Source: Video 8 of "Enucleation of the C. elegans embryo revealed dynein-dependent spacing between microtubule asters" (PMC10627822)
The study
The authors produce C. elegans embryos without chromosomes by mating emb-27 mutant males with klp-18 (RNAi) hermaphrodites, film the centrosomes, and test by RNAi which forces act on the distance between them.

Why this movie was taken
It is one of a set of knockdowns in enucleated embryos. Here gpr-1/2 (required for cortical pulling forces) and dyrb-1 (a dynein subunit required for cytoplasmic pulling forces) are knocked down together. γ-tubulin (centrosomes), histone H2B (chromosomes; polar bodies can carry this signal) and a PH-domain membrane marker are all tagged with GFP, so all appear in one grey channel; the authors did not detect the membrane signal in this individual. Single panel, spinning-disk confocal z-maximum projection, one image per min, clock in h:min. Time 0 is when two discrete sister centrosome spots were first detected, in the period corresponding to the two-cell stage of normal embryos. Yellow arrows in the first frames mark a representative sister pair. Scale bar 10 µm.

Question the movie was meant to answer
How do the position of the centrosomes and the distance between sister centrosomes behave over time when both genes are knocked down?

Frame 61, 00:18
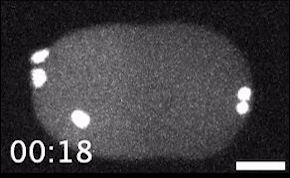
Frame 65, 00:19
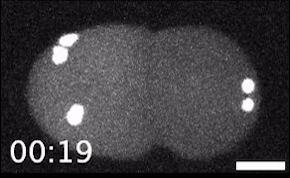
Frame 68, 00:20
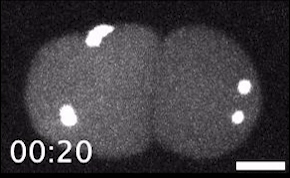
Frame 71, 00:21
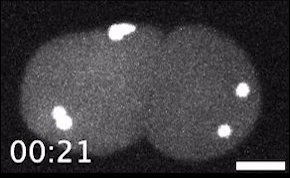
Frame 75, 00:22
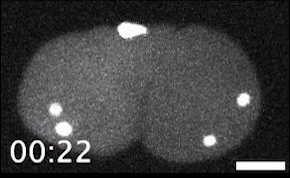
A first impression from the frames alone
Sister separation is biphasic: a long stall, then an abrupt burst within a minute of mid-embryo contraction. Seen: after small early widening the pair stays about 2-3.7 µm apart until 00:18, then widens from about 2.9 to 4.0, 6.3, 9.2 and 10.9 µm by 00:22. The burst begins in the same minute as the deep notches. Inference: the targeted pulling forces are not needed for this late step. Contraction-linked cortical flow is the leading candidate, with microtubule pushing or residual dynein as alternatives. It is notable because a mechanism that separates centrosomes without a nucleus and with both dynein-dependent pulling pathways targeted can cover more than 10 µm.

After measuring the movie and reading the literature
Late centrosome burst near an embryo squeeze
In one worm embryo lacking chromosomes and with both dynein pulling routes knocked down, one of two sister centrosome pairs stayed about 3 µm apart and then moved quickly apart as the embryo pinched; myosin-driven flow, which the authors already propose for a related dynein knockdown, is the likely but untested cause.

No movie tests myosin, microtubules or depth in this double knockdown, so the cause is inferred. The observation itself holds. Among 33 real one-minute images, the marked sisters stay 2.2-3.5 µm apart from 00:05 to 00:18, then reach 3.7, 6.3, 9.1 and 10.9 µm by 00:22 and 16.2 µm by 00:26. The outline notches on both sides between 00:18 and 00:19 at every threshold tried. At this sampling the two events cannot be ordered.

The link to contraction is weaker than it looks. In this embryo 1 of 2 sister pairs bursts and 1 of 2 notch episodes is accompanied by a burst. Among three enucleated movies with stalled spots, all three show late separation or dispersal, but it starts with the notch only here; it leads by about a minute in gpr-1/2 and one to two minutes in dhc-1. Where early spacing is strong, in unperturbed enucleated and dyrb-1 embryos, there is no stall to end.

The movement is one-sided. The upper sister stays about 19 µm from the waist while the lower goes from 18.8 to 4.5 µm. Simple flow toward the waist does not explain everything: the left pair moves away from it and the polar body crosses it. All four objects turn clockwise by different amounts, so a rotational component is likely. Equatorward and rotational flow remain unresolved.

The source paper already has the main point. It reports large, late, dynein-independent and myosin-dependent movement in dhc-1 embryos. Fig 6B shows nmy-2 RNAi removing it in nucleated dhc-1 embryos (n = 6 and 5). Fig 3B plots the late rise for exactly this double knockdown, 12 pairs from 5 embryos, close to dhc-1. Its text on this condition treats the 10-minute defect, and Fig 3A stops at 18 minutes. The simulation with both forces reduced stops at 15 minutes.

The first reader's interpretation is partly supported. Myosin-driven flow is my best explanation at about 70%. Residual dynein pulling keeps about 20%: dyrb-1 is not essential for motor activity, the burst can lead the notch, and nmy-2 loss can itself weaken cortical pulling. 'Not needed' is too strong for this knockdown alone. What is left as new is a one-sided event in one embryo, seen in projection.

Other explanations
1. Equatorward versus rotational flow (both actomyosin): unresolved. Four of four tracked objects turn clockwise by different angles. Rigid rotation cannot change the distance; unequal rotation can. The polar body lies at or outside the surface and is an imperfect tracer.
2. Residual dynein pulling that rises in late mitosis: about 20%. For: RNAi may be partial, dyrb-1 is not essential for dynein motor activity, and the burst leads the notch in 2 of 3 movies. nmy-2 RNAi can itself weaken cortical pulling. Against: dhc-1 RNAi has nearly the same late rise.
3. Microtubule pushing: about 5%. Against: one-sided movement, second pair stays close; the paper argues against pushing from dhc-1.
4. Projection artefact or other: about 5%. Depth is hidden, but the lower sister's 9.5 µm net in-plane path (00:18-00:22) is real movement.

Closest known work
PMC10627822 (source, opened): same stall and late movement, attributed to myosin-driven cytoplasmic flow; the claim comes from dhc-1 and is tested only in nucleated one-cell embryos. Left as new: one individual of the double knockdown with a one-sided burst and a non-bursting second pair. PMC7401816 (opened, passages): bidirectional equatorward cortical flow at furrowing; gpr-1/2 RNAi delays it; not about separating centrosomes in enucleated embryos. PMC6803361 (opened, passages): rotational and longitudinal cortical flow in cytokinesis, stronger under compression; supports the rotation rival. De Simone et al. 2016: not opened, known only through the source paper's citation.

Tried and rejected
A first peak list was swamped by cytoplasmic noise; thresholds and regions were tightened. Two-means output after 00:26 mixed in the polar body and was discarded. Simple equatorward convergence as a full account was tested by distance to the waist and weakened. Same-minute onset as a general rule was tested in V6 and V7 and failed by 1-2 min. V9 pair identity and V10 automatic tracks were too ambiguous for numbers. Flow was not measured: one noisy projection per minute. Playback repeats as the cause of the jump were rejected.

